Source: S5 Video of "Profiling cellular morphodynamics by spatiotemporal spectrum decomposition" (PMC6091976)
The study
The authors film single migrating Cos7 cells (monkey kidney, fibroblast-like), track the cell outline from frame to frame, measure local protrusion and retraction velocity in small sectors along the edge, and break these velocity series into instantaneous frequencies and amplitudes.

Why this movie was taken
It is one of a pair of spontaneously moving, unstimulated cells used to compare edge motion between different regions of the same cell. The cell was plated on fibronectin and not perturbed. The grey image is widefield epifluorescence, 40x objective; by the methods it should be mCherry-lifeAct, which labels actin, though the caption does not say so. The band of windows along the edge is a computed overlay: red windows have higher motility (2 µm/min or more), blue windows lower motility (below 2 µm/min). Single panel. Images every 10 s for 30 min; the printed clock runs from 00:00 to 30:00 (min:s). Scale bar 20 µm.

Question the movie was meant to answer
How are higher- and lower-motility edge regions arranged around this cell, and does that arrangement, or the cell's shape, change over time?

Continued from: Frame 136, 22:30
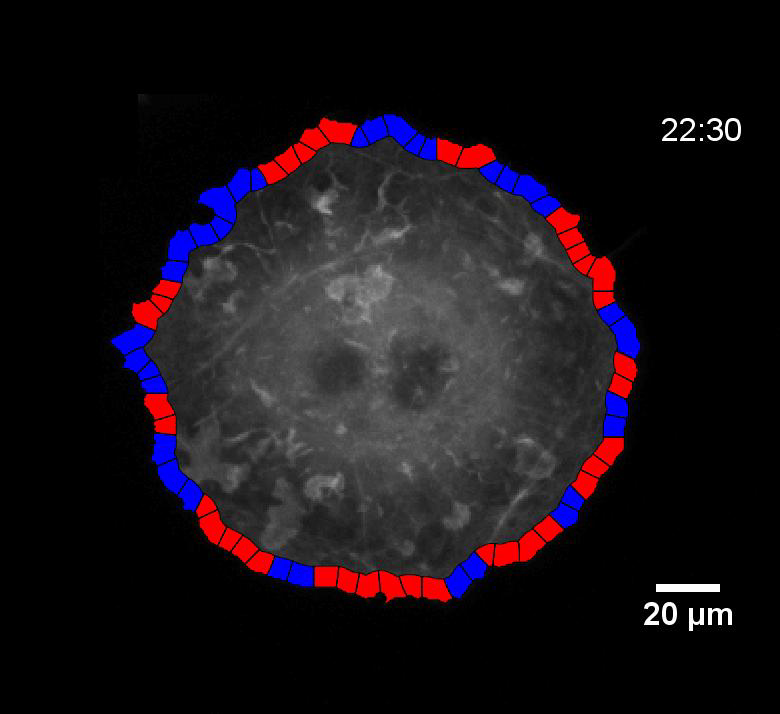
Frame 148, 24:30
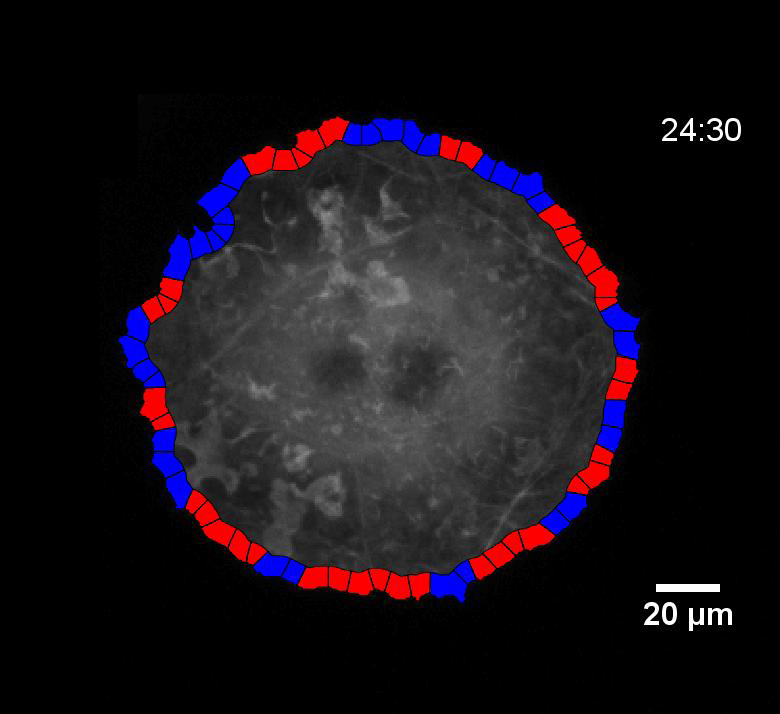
The cell gives up its sharp left projection and advances a neighbouring stretch, still without a front. The tip withdraws about 3 µm and blunts by 23:10 as the lobe above it swells, so the adhesion inferred there probably released. The upper-left margin above the bay advances about 4 µm from 23:50, while the bay gains a second notch. The upper-right thread swings downward, shortens and is lost by about 23:50, strengthening the filopodium reading; a spike forms at the bottom corner.

Dorsal actin assembles and collapses on different schedules. One upper-left patch gains a neighbour beneath it by 22:50, and they join into a long, lobed band, as a spreading ruffle would. Left of the nuclei, a fold opens into a ring around 22:50–23:10, then collapses to strands. The lower-right patch brightens until about 23:40–23:50, then loses about 40% of its contrast within 40 s and is scattered fragments by 24:30, much faster than it grew. This suggests ruffle collapse or rapid actin disassembly; uptake remains unproven.

Ten higher-motility clusters remain dispersed.

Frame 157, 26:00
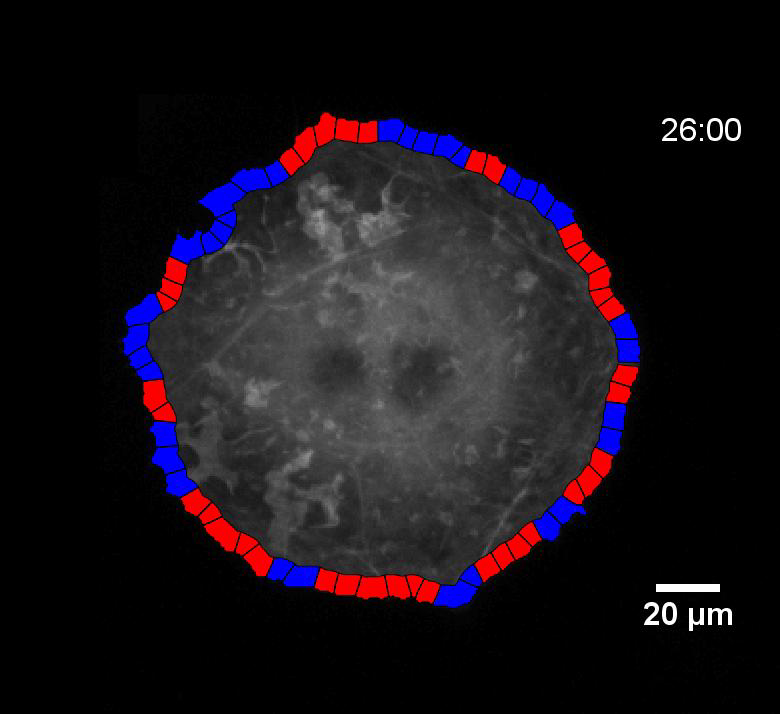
The cell withdraws its upper-left margin, pushes out its bottom corner and gathers dorsal actin beneath its upper margin, still without a front. The upper-left stretch that had advanced draws back steadily by roughly 5–6 µm, so that protrusion was short-lived. The bottom corner meanwhile advances about 3–4 µm and broadens, absorbing its spike, probably through local actin assembly. Much of the first stretch and all of the second are labelled lower-motility, so the class does not predict these large movements. The tongue dividing the bay beside the upper-left stretch disappears by 26:00, leaving one rounded hollow. Curved actin strands sharpen behind it, perhaps bundles carrying contractile tension to its rim, though ruffle edges could look similar. Both upper-right corners smooth, while a small spike emerges at the lower right from about 25:30.

Dorsally, the upper-left ruffle broadens and its neighbouring fold fills into a bright patch, while the patch above the nuclei thins to strands. A compact spot appears at the upper right by 25:20. The lower-left ring opens into branches rather than closing, so cup completion there is not supported.

Ten higher-motility clusters remain dispersed.

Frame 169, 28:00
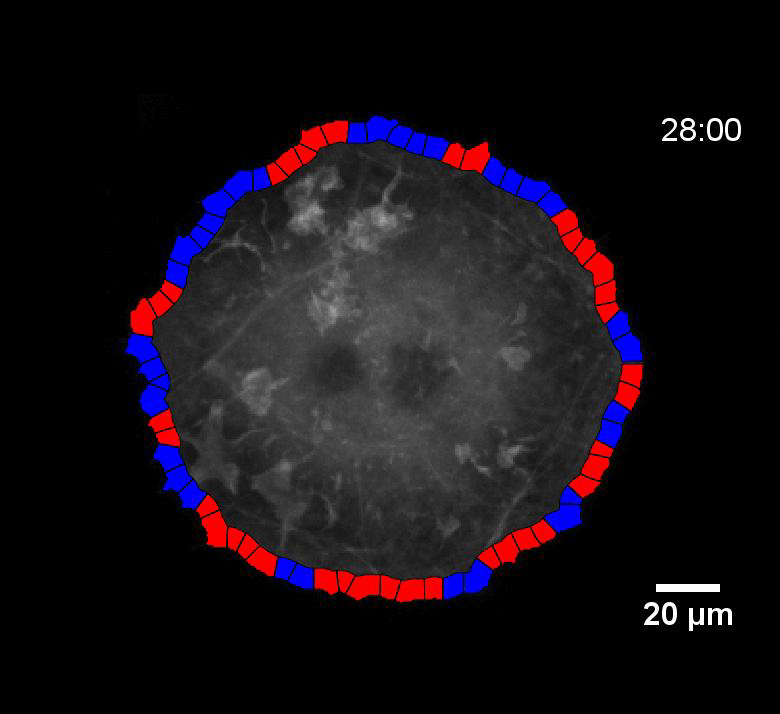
The cell refills the bay in its upper-left margin, so that withdrawal was reversible and there is still no front. The hollow shallows from about 26:40 and is nearly gone by 27:40. Its inner edge advances roughly 5 µm while the lips barely move, which fits local actin assembly better than release of the lips. The curved strands behind it remain, weakening my idea that their tension held the bay open. All this happens in a stretch labelled lower-motility. Elsewhere, the bottom corner recedes about 3 µm, the lower-right spike is lost by 26:20, and a small point emerges on the upper margin from about 27:20.

Dorsal assembly keeps relocating. The upper-right spot opens into a ring by 26:40–27:00, turns ragged and is gone by 28:00, as a collapsing ruffle would, while a second patch below it enlarges. The lower-left complex dims to a sheet, and folds gather above the left nucleus.

Ten higher-motility clusters remain dispersed.

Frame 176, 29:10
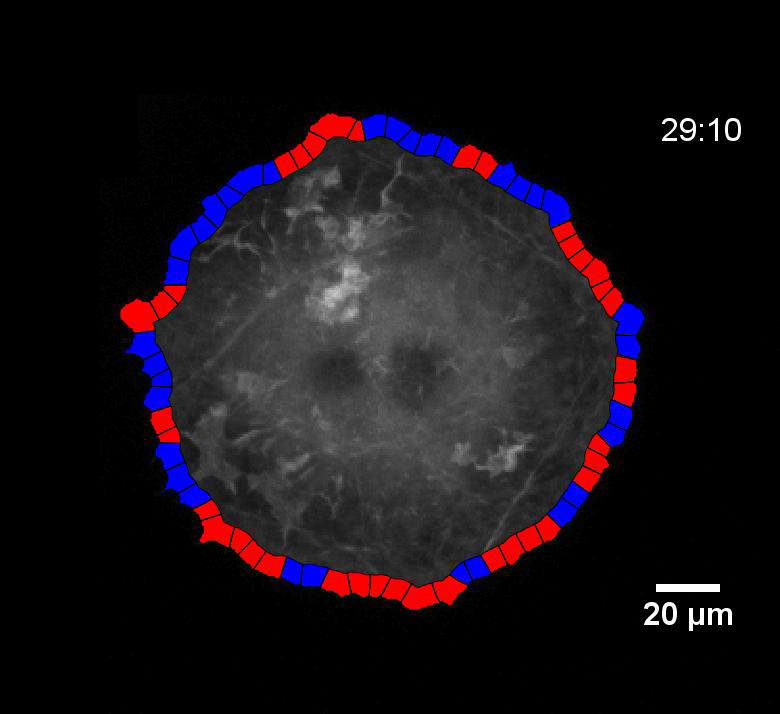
The cell pushes out several corners and draws in the edge between them, so its margin becomes more angular, still without a front. On the right, a corner advances about 4–5 µm, most clearly after 28:20, while the shoulder above recedes about 3 µm. Local actin assembly probably shifted along the margin, with retraction alongside. This corner's lower-motility label, despite an advance above 2 µm/min, further supports averaging. The left projection lengthens by about 3 µm, now by protrusion rather than withdrawal of its flanks, and the bottom corner regains its lost 3 µm. The lower-right lobe flattens, and the small upper-margin point withdraws.

Dorsal actin concentrates in the patch above the left nucleus, which brightens and condenses as the two patches above it fragment, and in an enlarging lower-right fold. The left and right patches fade. Competition for actin or independent ruffle cycles could both explain this.

Ten higher-motility clusters remain dispersed.

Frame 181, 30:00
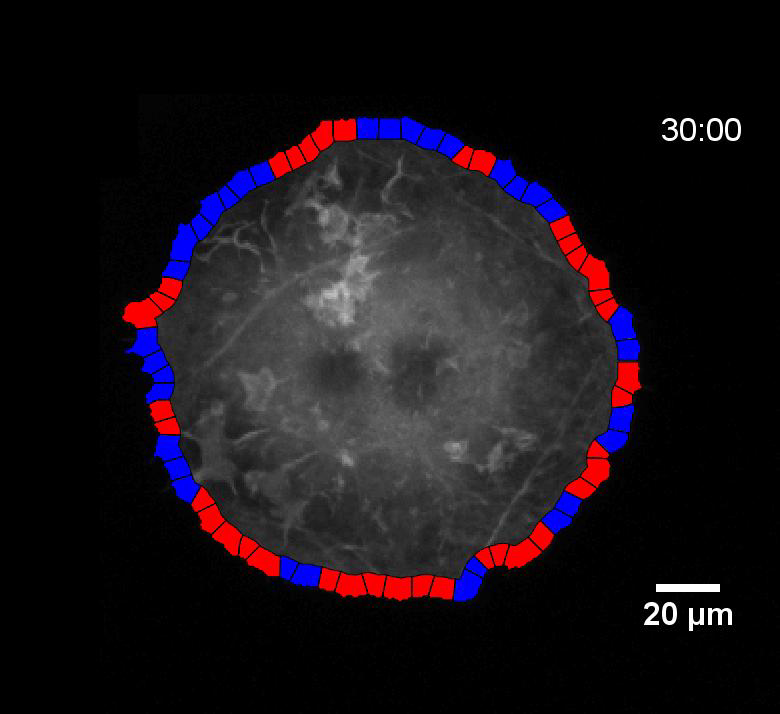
The cell advances two neighbouring parts of its lower margin and leaves a cleft between them, ending the movie still without a front. The lower-right edge bulges into a rounded lobe about 3 µm farther out, while the bottom corner shifts several micrometres toward it as its old tip withdraws. The cleft between deepens from about 29:20 mainly because its flanks advance while its floor slips back only about 1 µm, probably because actin assembly lagged there or an adhesion held it back. Elsewhere, the recently advanced right-hand corner and the lower-left corner retract about 2–3 µm; the left projection holds.

Dorsally, the lower-right fold breaks up beside a patch that condenses into a bright spot, while a rounded, ring-like patch forms above the bright one. The left patch regains definition, so its earlier fading was temporary.

Ten higher-motility clusters remain dispersed. Over 30 minutes the higher-motility label spreads from 37% to about half of the margin, yet the edge moves at nearly the same average speed in each ten-minute block and differs by little more than 0.1 µm/min between classes. The cell reshapes locally, ends about 3% smaller in area with its left side several micrometres farther in, and stays broadly round: motility without polarization.

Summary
This unstimulated Cos7 cell remodels its margin in short, local, reversible episodes and never builds a front. Such motion probably reflects Arp2/3-driven assembly opposed by actin flow, membrane tension and myosin, with adhesions holding temporary points; none of these was imaged.

The lower-right notch flattened and reappeared around 08:20–08:40 because its flanks moved while its floor stayed within about 1 µm; it evened out by 10:20 as the flanks retracted and the floor advanced. The left projection pushed out about 4 µm and fell back between 13:40 and 14:50. The right-hand projection lasted until about 19:00. A cleft at the upper left (21:00) opened into a bay by about 22:10 that stayed open until about 26:40 and refilled by 27:40, and a cleft formed between two advancing lower lobes at 29:20–30:00. Threads that lengthened, swung and vanished at the upper right were probably filopodia. Dorsal actin patches, probably ruffles or macropinocytic cups, assembled, curled and dispersed within minutes, while some longer bundles persisted. The cell stayed about 155–160 µm across, lost about 3% of its area and barely shifted its nuclei, so local edge motion largely cancelled and produced little net migration.

Higher-motility clusters rose from seven to nine at 10:00 and ten at 20:00. These stepwise changes came without jumps in the edge, so each window holds one label for a ten-minute block. Average edge speed was nearly the same in all three blocks, so the cell did not become measurably more active.

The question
Higher- and lower-motility regions alternate around the whole margin and never gather on one side. Seven higher-motility clusters cover 37% of the edge at first; nine (from 10:00) and then ten (from 20:00) cover about half. Some regions keep the higher label (lower left, part of the upper left), while others switch (left projection). The outline becomes scalloped and angular locally but remains broadly round.

The movie answers this partly. The dispersed arrangement and lack of polarization are clear, and contrast with the companion polarized cell, where one or two large clusters form. The timing of changes is not clear, because labels are fixed within blocks and do not separate protrusion from retraction; in the companion cell the blocks change at 11:40 and 16:40 instead. The strength of the regional difference is also doubtful: over one-minute steps the outline here moves 0.90 against 0.92, 1.01 against 0.89 and 0.94 against 0.92 µm/min under higher and lower labels, whereas in the polarized cell higher-labelled edges are about 15–55% faster. The authors' spectral measure may detect differences this outline, coarser than the original images, cannot. One cell cannot establish generality.

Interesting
1. Dorsal actin patches keep relocating. The upper half lost patches as the lower left gained them (12:00–13:40), but both had grown together just before, and the later lower-left loss (14:50) brought no matching gain above. Over the whole movie the two regions show no inverse relation, so independent cycles fit better than competition for actin. Test: inhibit Arp2/3, and add fluorescent dextran to see whether any patches are cups that take up fluid.

2. The upper-left bay refilled mainly from its inner edge, with curved actin strands still behind it (26:00–27:40), although the stretch was labelled lower-motility. Assembly may overcome local tension without the bay's lips releasing. I am confident of the motion, not the cause. Test: image paxillin and myosin light chain, and cut the strands by laser.

3. The cell appears binucleate, and large, round and unpolarized. Its size or two nuclei might dilute or divide polarity cues, but both links are speculative. Test: confirm with a DNA stain, compare mono- and binucleate cells of matched spread area, and image a Rac biosensor.

